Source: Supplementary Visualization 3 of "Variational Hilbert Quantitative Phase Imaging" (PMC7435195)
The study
The authors present a computational method, VHQPI, that turns a single interferogram (fringe image) of transparent cells into a map of optical phase delay, which depends on refractive index and thickness. They compare it with other single-image methods on simulated and real samples.

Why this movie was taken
It is the dynamic test, on live, unlabelled spermatozoa (species not stated). The sequence was recorded in off-axis mode on an Olympus BX60 microscope with a 20x/0.46 NA objective and 650 nm light. Six labelled panels show the same field. Top: the initial image (left) and its filtration by unsupervised variational image decomposition, uVID (right), both in grey. Middle: phase estimated by VHQPI, before (left) and after (right) numerical aberration correction. Bottom: the same pair for the reference Fourier transform method. Colours give phase in radians, blue low to yellow high; the colour bars run from -4 to 4 before correction and up to 2.5 after. There is no clock or scale bar; the frame interval is not stated.

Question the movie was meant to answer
How do the two methods render moving cells and the background between them, before and after aberration correction?

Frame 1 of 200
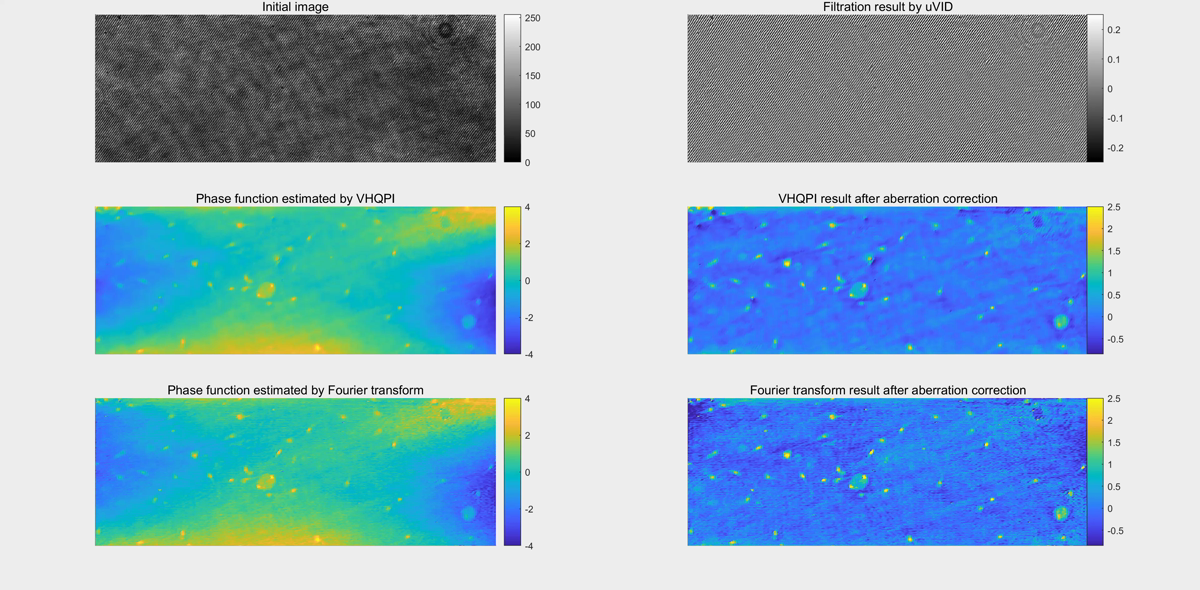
These are live sperm, each a compact head packed with condensed DNA and driven by a beating flagellum. In sperm generally, mitochondria in the midpiece and glycolysis along the tail supply ATP, and dynein motors use it to slide the axoneme's microtubules and bend the tail. The cells absorb almost no light, so they are nearly invisible in the raw interferogram. They do delay it: the dense heads stand out in the phase maps as small peaks, commonly 1 to 2.5 radians, while the thin flagella add so little delay that only a few heads show a faint streak.

At this moment dozens of heads lie scattered singly, pointing in various directions, with a looser group around a large rounded body. That body and a second one near the field's edge are several head-widths across but delay light less than the brightest heads. They are probably non-sperm round cells, such as leukocytes or immature germ cells, though residual cytoplasm or debris is possible. Two peaks on the first one's rim may be sperm touching or overlapping it.

One frame cannot show who is swimming. The sequence will test whether both methods follow moving heads; already the Fourier background is grainier, whereas VHQPI places a false-looking phase dip beside one head.

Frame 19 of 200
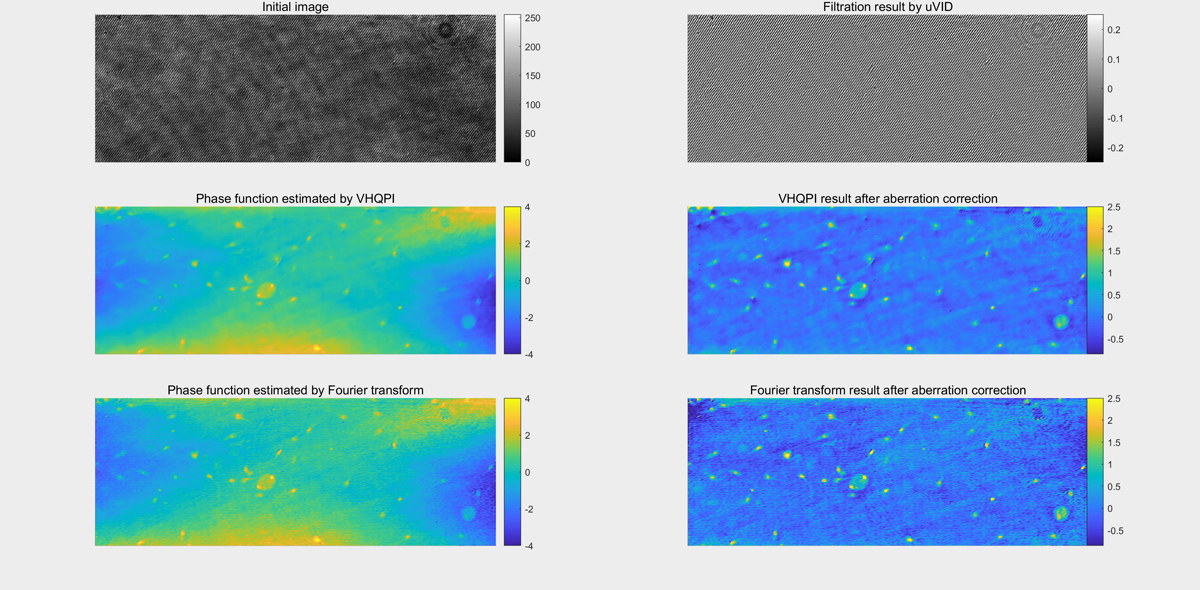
At least four sperm are swimming, while most of the others stay where they are. One leaves the edge of the large round body, one leaves the side of the second round body, one ahead of that cell heads for the nearest border, and a slower one passes beyond the elongated head near the large body. They advance roughly 0.8 to 1.6 head-lengths, each in its own direction among still neighbours, so flow through the whole field cannot explain it. The heads also swing from side to side as they go, which is expected when waves of bending along the flagellum push the head one way and then the other. A fifth head slips out over the field's edge.

The two peaks on the large body's rim stay in place, so they probably belong to attached sperm or to dense parts of the body. The still cells may be immotile or stuck to the glass.

The VHQPI dip beside the elongated head weakens late in the interval while the Fourier map shows no matching dip, which supports a reconstruction artefact.

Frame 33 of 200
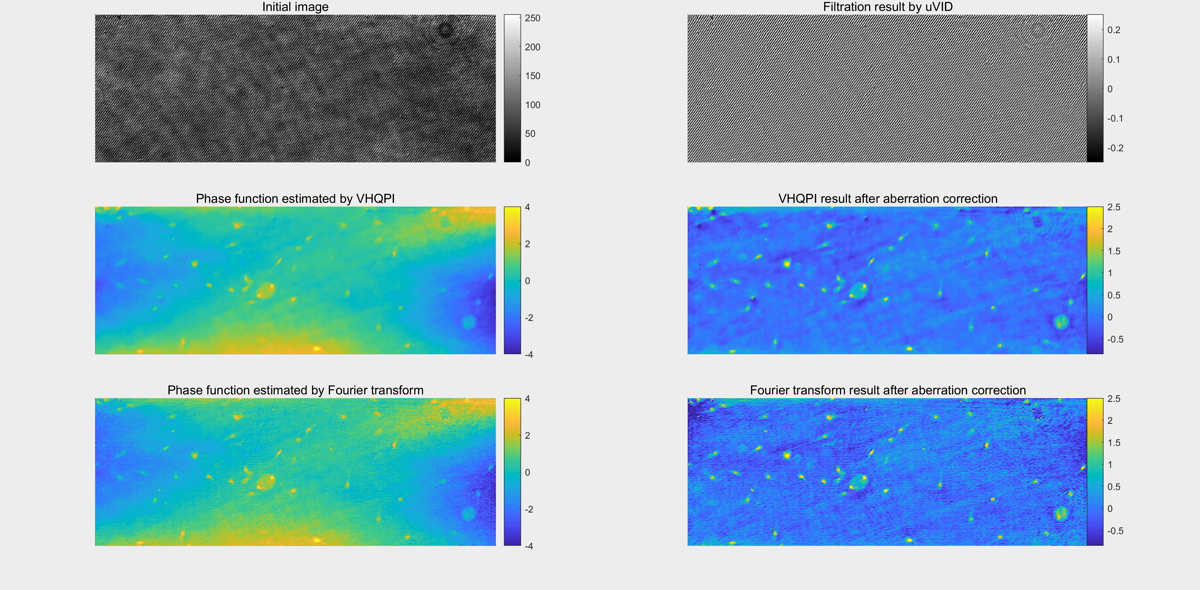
The four swimming sperm keep going, so this is sustained propulsion rather than a brief drift. The cell from the large round body and the one from the second round body each advance about 1.3 head-lengths, the one heading for the border about one, and the slower one a little over half. Both methods show the same displacements. The border-bound sperm swings its head most widely, by about half a head-length from side to side. Faint streaks lie behind some of the moving heads, on the side away from their travel, so they are probably the flagella that drive them. The peak near the second round body therefore changes shape because its sperm is swimming and yawing, perhaps also rolling a flattened head.

The head that had slipped out over the field's edge shows itself there again briefly, then leaves.

VHQPI's dip beside the elongated head disappears by about frame 31, while another beside a stationary head farther away persists. The Fourier map matches neither, so I read both as artefacts.

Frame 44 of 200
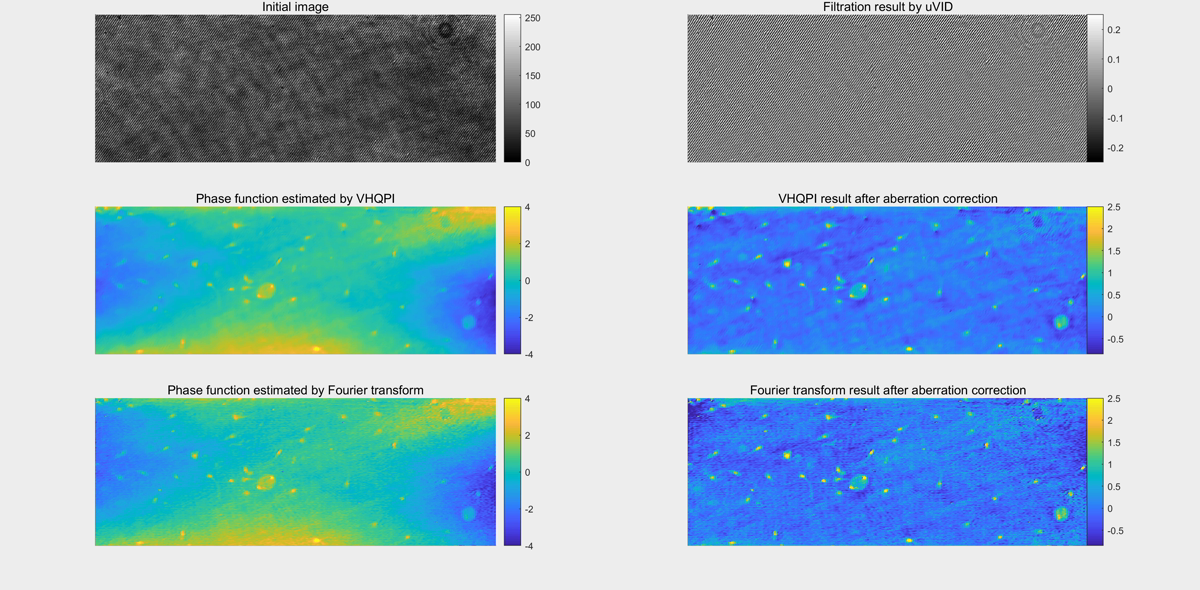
Several sperm that go nowhere are nevertheless active. At least five of the stationary heads, including one in the group by the large round body, have rocked about a fixed point since the start, the clearest once every 18 frames or so. Cells in a moving fluid would shift together, whereas these rock at different rates while other heads nearby stay still. Each is probably held by its head while dynein still bends its flagellum. Human sperm tethered by the head likewise keep beating and turn about the attachment (PMC5680276). Attachment thus accounts for the lack of progress in these cells, and they are alive.

The four free swimmers go on, by roughly 0.7 to 1.2 head-lengths over this short interval. The slowest has so far kept a nearly straight path.

The stationary heads' phase peaks stay broadly stable, giving no sign of widespread swelling or loss of dry mass. VHQPI's dip beside the elongated head is now absent, though dips persist beside other stationary heads.

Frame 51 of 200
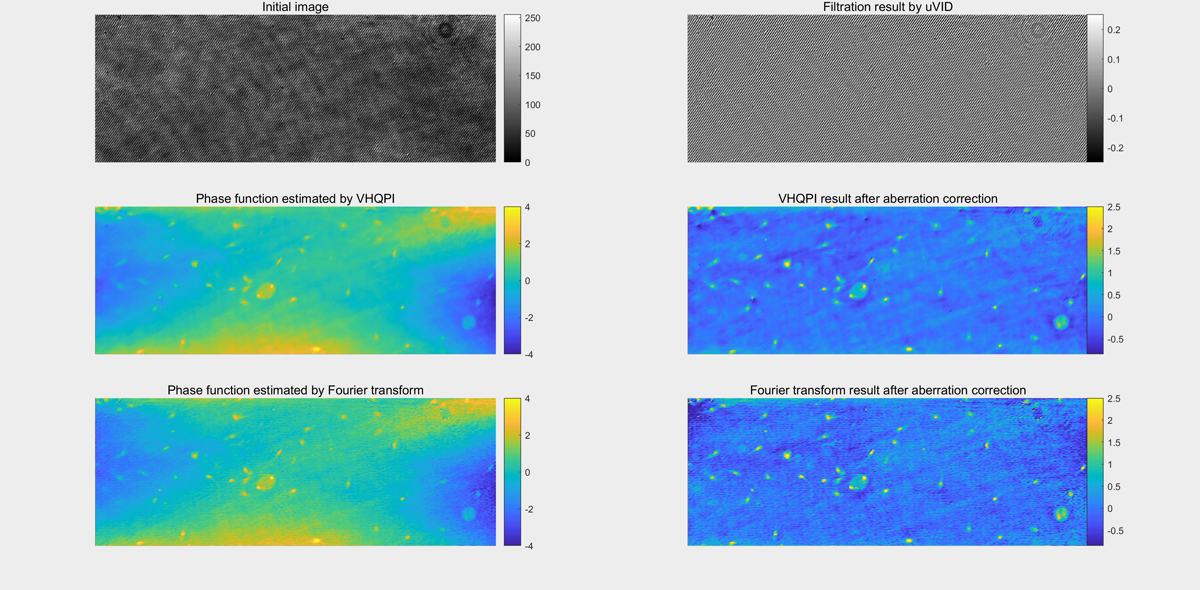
Two kinds of active sperm are now distinct: free cells that advance and held cells that rock in place. Even in these few frames the swimmers move about 0.3 to 0.8 head-lengths, and the most strongly rocking held head tilts part of the way through its swing, a faint tail bending beside it. In live sperm stuck by the head, a beating flagellum makes the head rock in this way, so these axonemes are working.

The swings also provide a clock of sorts. The free heads take roughly 10 to 15 frames for a full side-to-side cycle and the clearest held ones about 18, so the camera samples each beat many times and cannot be hiding it. Slower swings in held cells could come from extra drag at the tether, although a different physiological state is possible. Tethered human sperm beat at about 20 cycles per second (PMC5680276). If these cells are similar or a few times slower, 200 frames would cover only about half a second to a few seconds, but that is a guess.

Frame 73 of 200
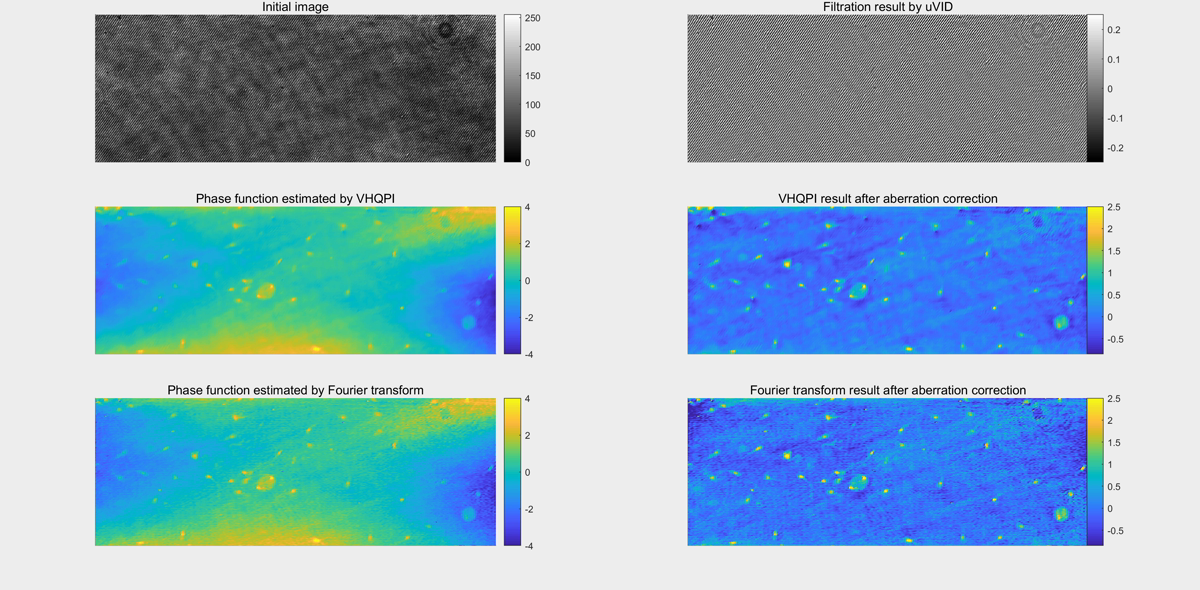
The swimmers separate clearly from the rest over this longer interval. The sperm from the second round body advances about 2.4 head-lengths, its swinging head keeping to an almost straight average path. The border-bound one comes close to the field's edge, and the slowest covers about 1.4 head-lengths as its path begins to bend. A gentle, steady bend suggests that its flagellum beats more strongly to one side; in mouse sperm that do not roll, an asymmetric beat produces circular paths (PMC4354980).

Among the roughly forty heads in view, most neither travel nor rock: their positions oscillate by less than about a twentieth of a head-length. Firm adhesion along the head, or axonemes that are not beating, would each explain that, so it says nothing certain about viability. The handful that rock complete about one more cycle.

The heads and both round bodies show no visible sign of swelling or lysis, apart from an overlapping pair of heads at the border whose combined outline changes as one shifts against the other.

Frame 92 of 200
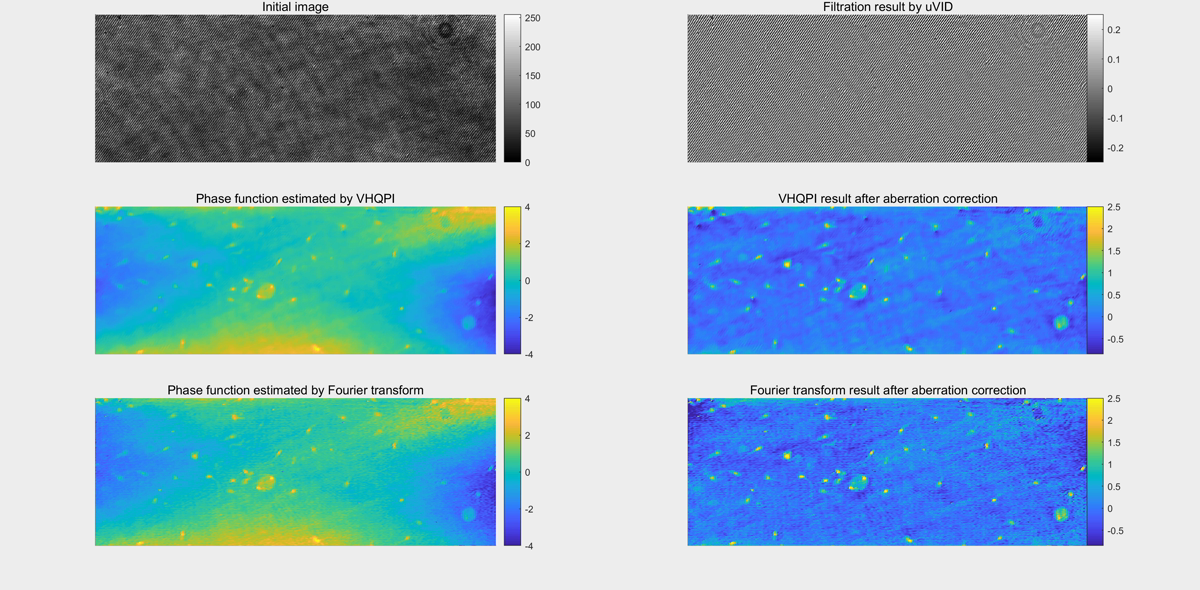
The border-bound sperm swims out of the field at about frame 92, ending a run of about six head-lengths since the start. The sperm from the second round body continues on its straight line for nearly two head-lengths, and the one from the large round body covers about 1.3, coming within two head-lengths of a held head in the adjoining group. Because the swimmers head in different directions at roughly constant speed, their propulsion must come from the cells themselves. The held heads keep rocking in place and the inactive ones stay still.

The second round body offers a small clue to its identity. Both corrected maps show two denser patches inside it, with a weaker gap between them, and these stay in place through the interval, so they are probably real structure rather than noise. A lobed nucleus, as in the neutrophils often found among leukocytes in semen, is one possibility; two nuclei in an immature germ cell, dense cytoplasm or sperm lying over the cell are others. Phase alone cannot decide, because it combines thickness with refractive index.

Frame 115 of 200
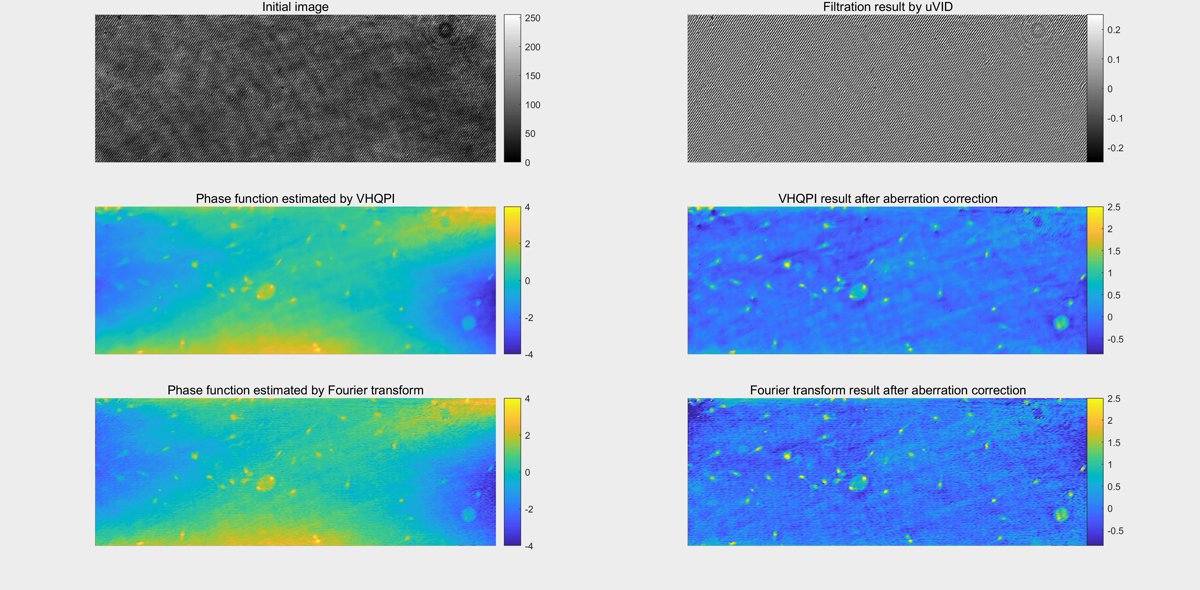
Three swimmers remain, each advancing about 1.2 to 1.5 head-lengths. The slowest now bends its path more strongly, as expected if its beat stays asymmetric. The one from the large round body has just passed within two head-lengths of a held head, and by the end of the interval that held head is starting to turn. The passing cell's tail, which should trail well behind its head, may have brushed it or stirred the fluid around it, but the turn could equally come from the held cell's own beat.

Near the border, a weaker head separates from the bright head it had overlapped, so that earlier peak was two sperm.

Both round bodies keep their outlines, and the two denser patches in the second persist. An attached, active leukocyte can spread or crawl, and neither body visibly does so. That is weak evidence against one, because the head swings of the sperm suggest that only a second or so may have passed, and crawling is too slow to notice in that time.

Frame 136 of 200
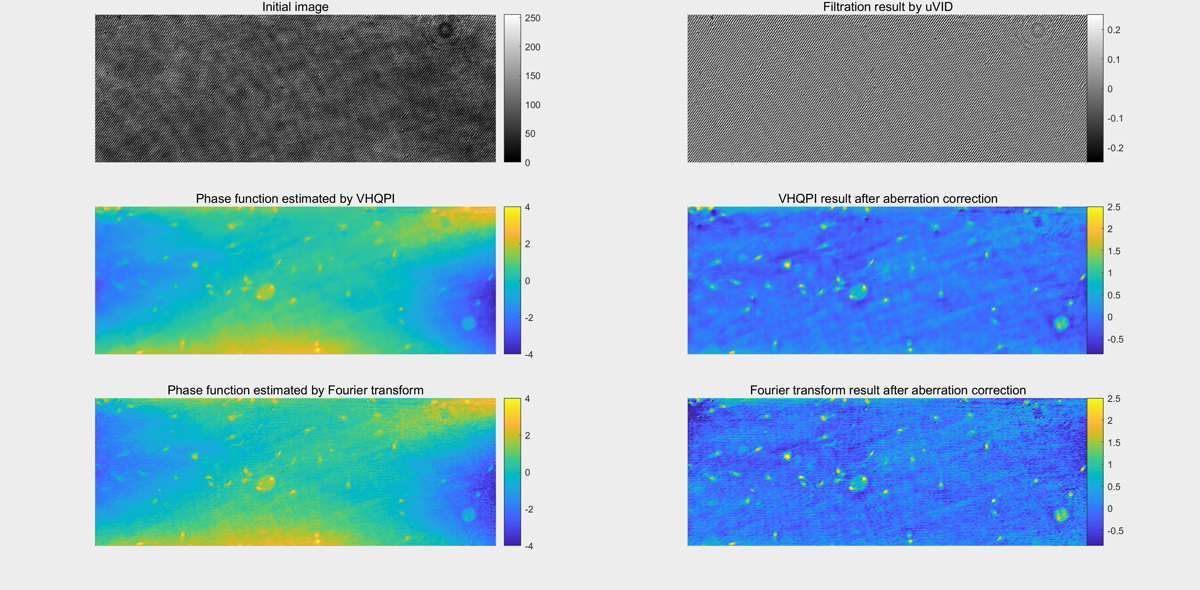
One held sperm swings round on its attachment. Its head, by the large body's group, turns through roughly a right angle and shifts by about half a head-length without leaving, as a cell would if tethered at one point. The swimmer that recently passed it moves on and comes within about one head-length of the next held head. A contact or a disturbance in the fluid from that passage may have set the turn off, although a change in the held cell's own beat is possible.

Elsewhere a partly held head creeps forward by almost half its length while its visible tail swings from one side to the other, so weak flagellar drive probably pulls it against its attachment. A new head appears at the border near the elongated head at about frame 120. The sperm from the second round body continues almost straight, and the curving one now travels roughly at right angles to its starting direction.

Other attached heads either rock as before or stay still, and both round bodies keep their structure.

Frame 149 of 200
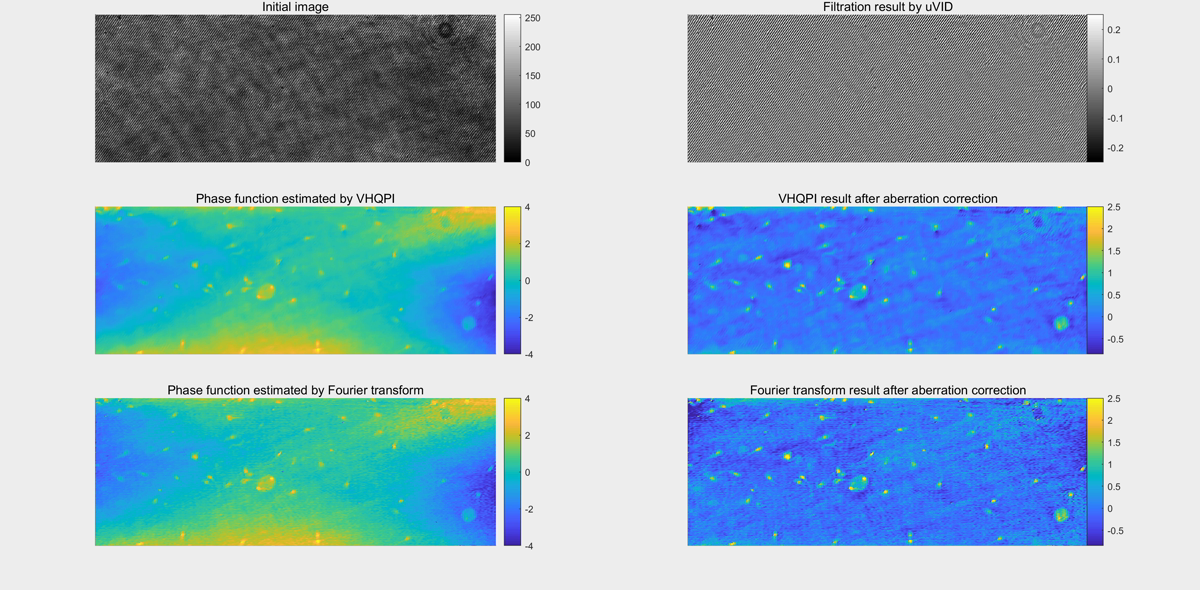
A free swimmer meets a held sperm. The cell that started at the large round body comes up against the next head along its path, and at about frame 142 their peaks merge; neither visibly loses its place or course in this interval. Such encounters are common in crowded samples, and in mouse sperm loose attachment to other cells has been described (PMC4354980), but this one keeps moving.

At about the same time a new sperm swims in over the border opposite the elongated head, and another slides along the border nearest that head. The sperm from the second round body and the curving one go on by about 0.9 head-lengths each.

The elongated head near the large body appears to lose phase delay late in the interval in the VHQPI map, where a dip opens beside it. Real thinning, leakage of dry mass or a roll of a flattened head should lower the delay in both reconstructions, yet the Fourier map keeps this head as a compact peak in the same place. The cell has therefore probably not changed, and the fading is best read as a local VHQPI error.

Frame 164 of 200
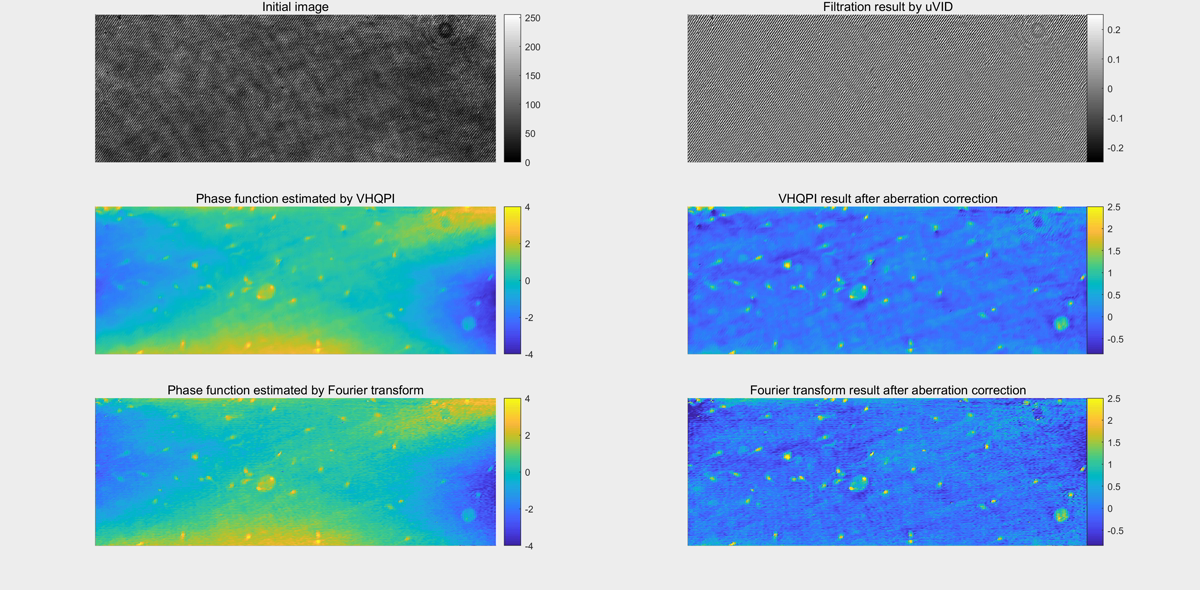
The swimmer slips past the held head. The two peaks overlap at about frame 156, and by the end of the interval the swimmer lies a little over one head-length beyond, while the held cell is still in place and rocking. The meeting neither captured the free sperm nor dislodged the attached one, so the tether is firm, and the swimmer may have passed slightly above or beside it in the fluid.

Two newcomers move into the field from opposite borders. The one near the elongated head ends its slide along the border with a sharp turn and swims inward by more than a head-length; the other advances about 1.2 head-lengths toward the large round body. The sperm from the second round body covers about 1.4 head-lengths and the curving one about 0.9.

The elongated head still looks weak in VHQPI but stays a compact peak in the Fourier map, which supports the reading that the method, not the cell, changed. Neither round body visibly spreads, crawls or swells.

